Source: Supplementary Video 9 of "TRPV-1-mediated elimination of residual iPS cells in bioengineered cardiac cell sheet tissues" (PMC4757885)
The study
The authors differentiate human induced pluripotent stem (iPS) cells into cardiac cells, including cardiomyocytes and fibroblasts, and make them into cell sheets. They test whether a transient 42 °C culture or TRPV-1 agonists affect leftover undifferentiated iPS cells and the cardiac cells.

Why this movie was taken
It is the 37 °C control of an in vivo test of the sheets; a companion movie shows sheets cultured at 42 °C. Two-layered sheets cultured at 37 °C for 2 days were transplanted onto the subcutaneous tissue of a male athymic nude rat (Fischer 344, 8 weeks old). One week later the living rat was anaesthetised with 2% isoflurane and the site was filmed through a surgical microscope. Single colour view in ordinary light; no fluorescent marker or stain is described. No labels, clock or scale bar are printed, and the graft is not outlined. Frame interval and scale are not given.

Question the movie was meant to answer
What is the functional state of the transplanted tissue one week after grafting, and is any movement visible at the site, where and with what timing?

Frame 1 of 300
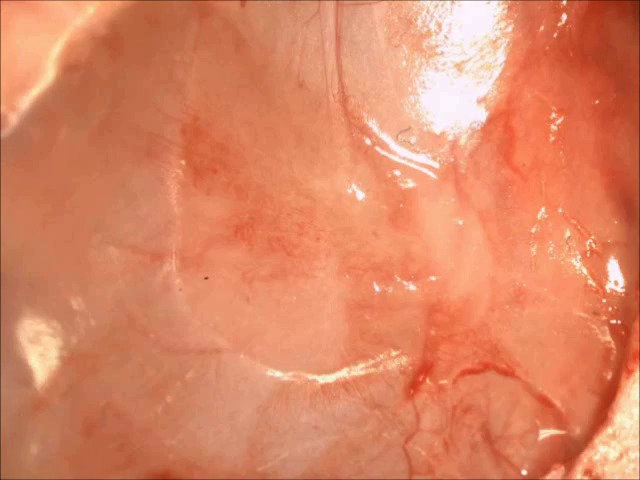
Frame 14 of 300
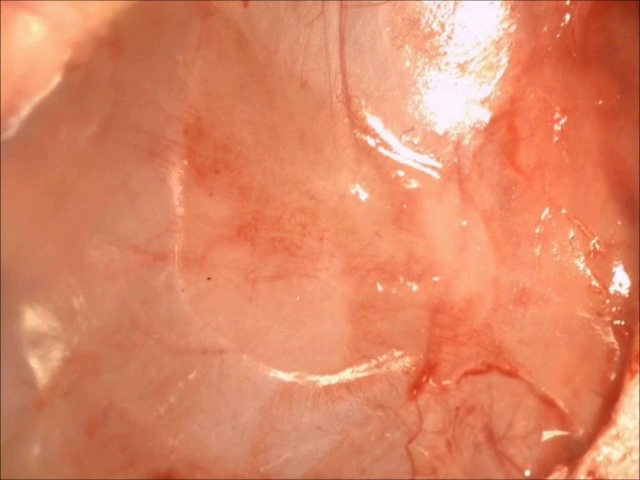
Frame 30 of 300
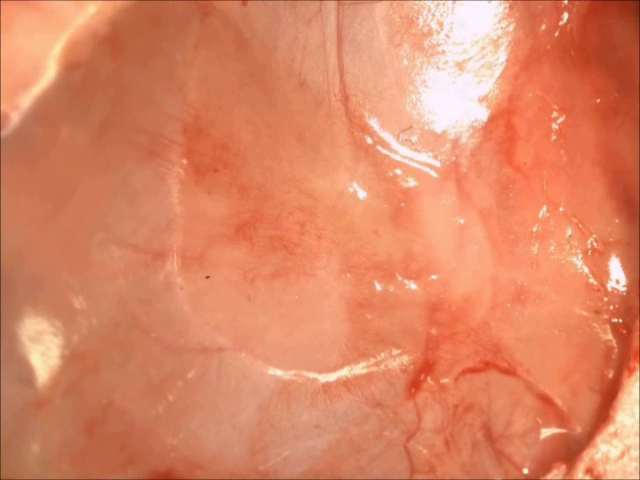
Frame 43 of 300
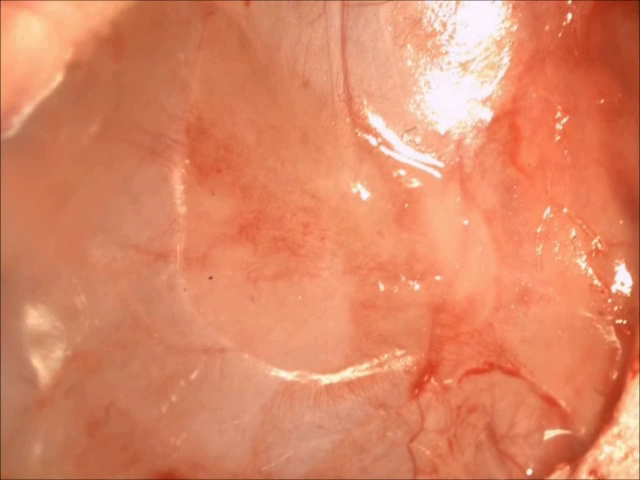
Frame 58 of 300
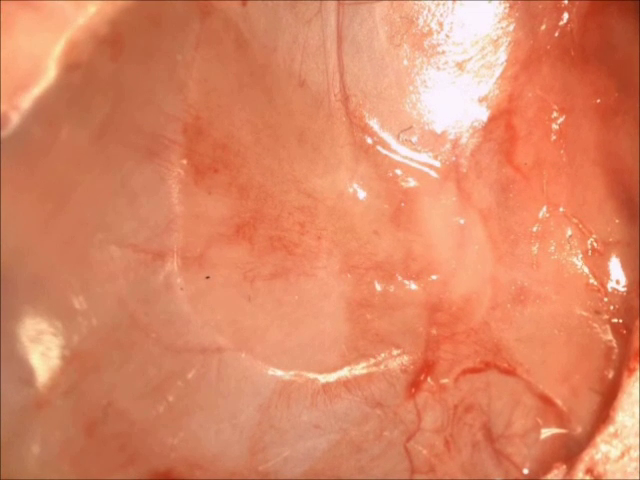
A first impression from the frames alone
Local beat stays almost exactly two per breath, slips once, then returns toward its old phase. Seen: noted contraction peaks run from 3 to 289, 20 intervals averaging about 14.3 frames. Breath peaks run from 17 to 274, averaging about 28.6 frames, so half a breath is also about 14.3. After one 19-frame interval (129 to 148), pause contractions begin 14 to 15 frames after the breath's peak instead of 11 to 12, then move back to 12 to 13 by about 257 to 287. Inference: a fully independent pacemaker would match half the breath this closely only by chance, whereas a slip followed by return is what loose 2:1 entrainment predicts. A fixed passive recoil should not slip. The plausible new possibility is a human cardiac graft whose pacemaker is weakly timed by host respiratory stretch. One slip and one-frame timing errors make this suggestive only. It also depends on the breath-time beats being real; they are partly unmasked only when late, near 163, 190 and 218.

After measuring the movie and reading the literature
Graft beats near twice per breath, locking unproven
In one movie a human heart-cell patch under a rat's skin beat almost twice per breath, hesitated once and drifted back to its old timing, but ten breaths and one hesitation cannot tell timing by breath from an independent beat that happens to have nearly this rate.

What decides the question could not be tested. There is no altered ventilation, apnoea, electrogram or airflow, and the movie holds one slip in ten breaths.

The graft is contracting. Small reflections in the middle of the field switch on and off in each of 20 fully timed cycles, about every 14 frames, and motion averaged over ten pause beats converges on that area. This is separate from the large breathing movement every 28-29 frames.

The first reader's observation holds. Beats fall almost exactly twice per breath until frame 130. Then come intervals of 17.6 and 15.9 frames, rather than one of 19. Pause beats then follow the breath by 17-18 frames instead of 14, and return to 14.8-14.9. In 5 of 5 breaths after the slip the breath-time beat lags the breath peak, most clearly near frame 159, which argues against passive recoil. In the 5 earlier breaths beat and breath coincide and cannot be separated, so the exact place of the long interval is uncertain.

The cause stays open. A constant 14.0-frame period with one two-beat hesitation fits all 20 beats to 0.36 frame. A locked model with exponential return fits slightly better (AICc -35.1 against -32.7). Three of four return steps are even, as free drift predicts; the fourth is flat, as locking predicts. Intervals shorten with lateness a little more than a free-running simulation gives, p 0.01-0.14 by assumed noise. The beat became slightly faster (14.08 to 13.95 frames) while half-breath lengthened (14.16 to 14.37). That looks independent, but an oscillator catching up after a slip would do the same. The beats just after the hesitation may also be a rebound.

The single companion graft (Video 10) gives no support: about 2.45 beats per breath over seven breaths. Its timing is noisier and its sheet was treated differently.

The paper reports only that both grafts beat; neither the passages read, Figure 5 nor the supplement gives rate or breath timing. The nearest opened paper, PMC5371992, shows human sheets in nude rats beating independently of the host heart. Mechanical pacing with slips is known for cells on gels (PMC5797104), and stretch changes beating in culture (PMC9541716). What is left as new is the near-2:1 timing and one slip in this movie.

My judgement: a free-running graft with a chance near-2:1 ratio and one unexplained hesitation, about 68%; respiratory coupling, about 20%. A slow brightening and deformation around frames 100-220 overlaps the slip and may have played a part.

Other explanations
1) Weak 2:1 entrainment by respiratory stretch, with slip and relaxation. For: ratio 2.01 before the slip, best AICc, levelling in the last 2 delays, phase dependence. Against: 3 evenly spaced return steps, average ratio 2.06 after slip, companion at 2.45 (0 of 1). About 0.22.
2) Short post-pause rebound (beats of 13.7 and 13.4 frames) in an independent pacemaker, which could give the phase dependence without breath coupling. Counted within the best explanation; untested.
3) Passive recoil or breath-triggered movement. Against: lag of 4.4 frames that shrinks over 5 of 5 post-slip breaths while breath intervals stay steady. Pre-slip breath-time events alone could not exclude it. About 0.05.
4) Host heartbeat. Against: only two events per breath is slow for a rat (established knowledge; frame rate not given), and motion converges on one area. About 0.04.
5) Dropped or duplicated frames: no duplicates, breath intervals steady. About 0.01.
6) A slow brightening and deformation at about frames 100-220 overlaps the slip: a disturbance of the preparation may have caused the hesitation under any of these.

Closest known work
Nearest: PMC5371992 (opened): human iPS cardiac sheets around the vena cava of nude rats beat spontaneously (54 +/- 6 per min at 4 weeks), independent of host artery pulsation and host heart potentials. Same: independent human graft in rat. Differs: site, age, electrical recording; breathing is not analysed in the passages read. Left as new: only the near-2:1 timing with breath and the single slip and return in this movie.
PMC5797104 (opened): theory plus described experiments in which a mechanical probe entrains neonatal cardiomyocytes, with plateaus and phase slips near threshold and about 15 min to pace. Same: proposed mechanism. Differs: cells on gel, no breathing animal.
PMC9541716 (opened): murine cultures; stretch and release each transiently speed beating. Differs: in vitro, no locking in the passages read.
PMC6773847 (opened): beat-interval variability of hESC- and hiPSC-derived cardiomyocytes without drug. Differs: in vitro.
PMC12477673 (opening of abstract only): intermittent coupling of engineered tissue in rabbit myocardium.

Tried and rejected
Dense-flow displacement and divergence in six boxes showed no clear mid-pause beat by eye. First glint boxes were misplaced, corrected from the phase-averaged difference map. First stabilised timing script failed, rerun as a check. Companion peak lists have missing or breath-distorted beats (residual SD 1.6-2.6 frames), so only its period and ratio are used; its phase slide (0.97 to 0.77 over alternate breaths) comes from a fitted period, and exact 5:2 locking was not formally tested. In vitro movies were too short (72 frames). My earlier argument that failure to follow slower breaths refutes locking was dropped, since catching up after a slip predicts the same.

